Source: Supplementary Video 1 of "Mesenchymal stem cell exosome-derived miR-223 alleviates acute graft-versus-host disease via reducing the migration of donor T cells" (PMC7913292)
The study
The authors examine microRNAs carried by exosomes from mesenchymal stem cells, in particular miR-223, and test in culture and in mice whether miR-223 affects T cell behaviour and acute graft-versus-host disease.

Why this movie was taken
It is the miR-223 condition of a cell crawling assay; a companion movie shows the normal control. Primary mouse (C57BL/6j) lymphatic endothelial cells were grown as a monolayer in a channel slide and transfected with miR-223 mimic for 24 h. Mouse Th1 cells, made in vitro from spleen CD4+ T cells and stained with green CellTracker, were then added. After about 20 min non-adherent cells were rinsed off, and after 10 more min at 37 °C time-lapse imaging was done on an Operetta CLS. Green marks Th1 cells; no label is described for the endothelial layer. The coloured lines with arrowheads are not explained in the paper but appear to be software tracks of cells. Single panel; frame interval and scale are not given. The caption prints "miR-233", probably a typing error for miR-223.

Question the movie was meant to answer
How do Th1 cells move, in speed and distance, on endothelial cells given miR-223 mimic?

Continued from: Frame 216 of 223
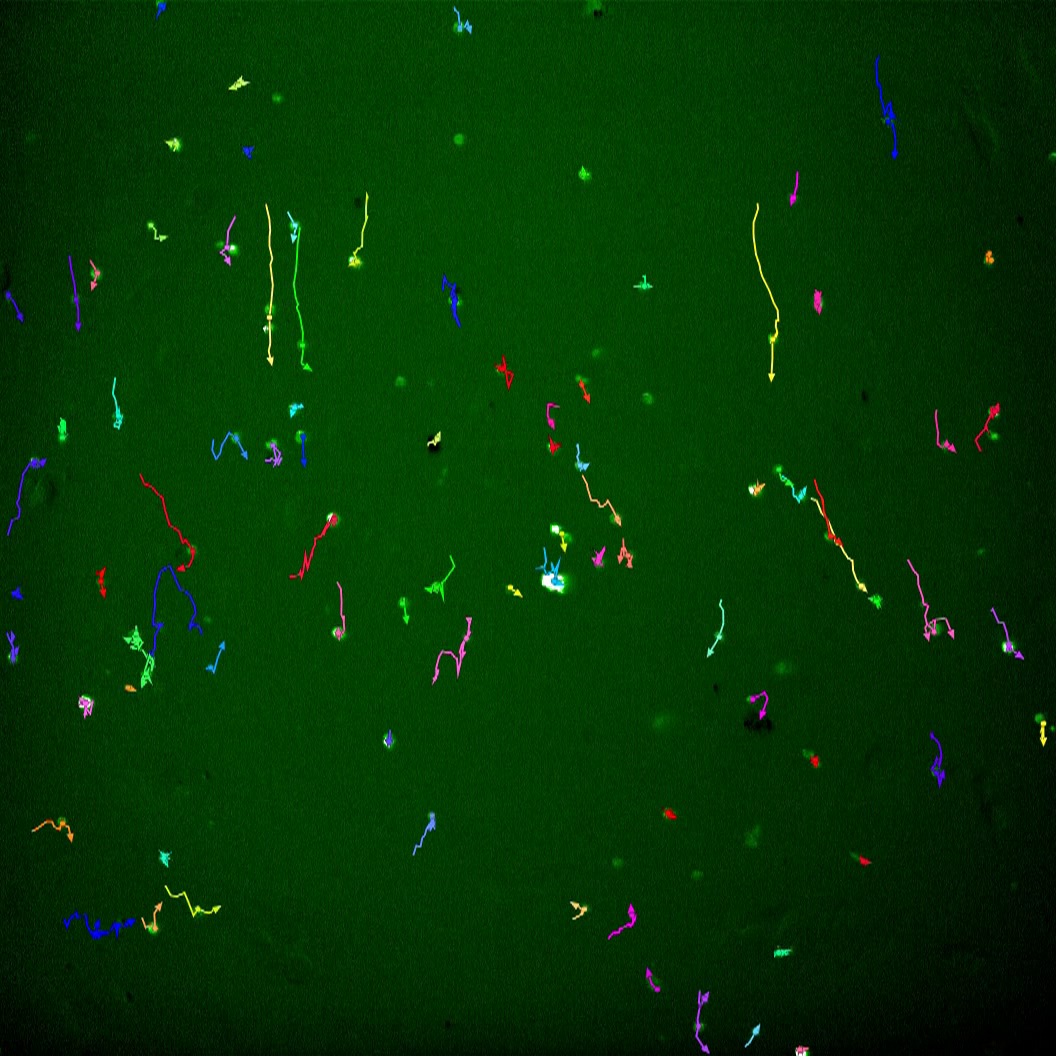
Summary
Th1 cells on miR-223-treated lymphatic endothelium move according to three competing influences: adhesion, their own traction and a probable residual flow. T cells can hold endothelium through integrins such as LFA-1, but neither ligands nor forces were measured here. The film holds only 26 different images, each repeated for about eight frames (the first through frame 23), so brief pauses and bursts cannot be resolved. By frame 32, some cells crawl in differing directions while others, mostly in the upper field, drift together past stationary landmarks. This drift weakens toward the middle, and in the lowest quarter moving cells go slightly more often the other way.

From frame 41, cells detach, slide and re-arrest; similar transitions recur near frames 72, 104, 137, 161 and 176. Some blurred cells sharpen, and one is apparently captured by frame 137, although blur alone proved unreliable evidence of floating. The clearest crawler works against the drift, slips back after frame 104, regains ground by 128 and ends farther upstream at 216. A few cells barely leave their starting sites throughout. The bright clump travels far before frame 120, then almost stops. The Th1 population therefore mixes holding, crawling and passive carriage.

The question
The movie answers the question partly: it shows how Th1 cells move, but not whether miR-223 changes that movement. Many cells stay local in frames 1–216. The clearest upstream crawler gains about 13% of the field width over frames 1–216 and only about 7% after frame 56, while the clump covers more than a quarter of it by frame 120, probably by drift. Absolute speeds cannot be given without scale and frame interval. Drift could inflate averages; split tracks shorten distances, and tracks on a dark landmark or on places without visible CellTracker signal add non-T-cell points. The mimic does not abolish crawling or holding. In the companion normal-control film many cells also travel in a common, often oblique direction, on smoother, longer paths. Directional movement is therefore not peculiar to the mimic, and the two slides probably had different residual flow, so a speed difference between them cannot be assigned to miR-223 without removing drift.

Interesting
Some Th1 cells advance against the drift while neighbours are swept past (frames 72–80 and 113–128). This could be LFA-1-guided upstream migration, or undirected crawling that happens to point upstream. Local counter-currents are a third possibility, because blurred bodies in the lower field also move against the upper-field drift. I am fairly confident of active traction in the steady crawler, but not of flow sensing. Controlled flow, flow reversal and LFA-1 or ICAM-1 blockade would test it.

The clump nearly stops after frame 120. Its bonds may be strengthening, or it may have been carried into the mid-field, where drift is weak. A general fading of the flow is less likely, because upper-field cells still drift as fast through about frame 176. I am sure of the slowing, not its cause. Inert beads would map the flow, and stepped shear would measure attachment strength.

A small subset with clear CellTracker signal holds almost the same position from frame 1 to 216 while others move. These cells may be firmly arrested, non-motile or dying, or may sit on endothelium that took up more mimic. The persistence is clear; the cause is a guess. Viability dye, labelled mimic and ICAM-1 staining after imaging would separate these.

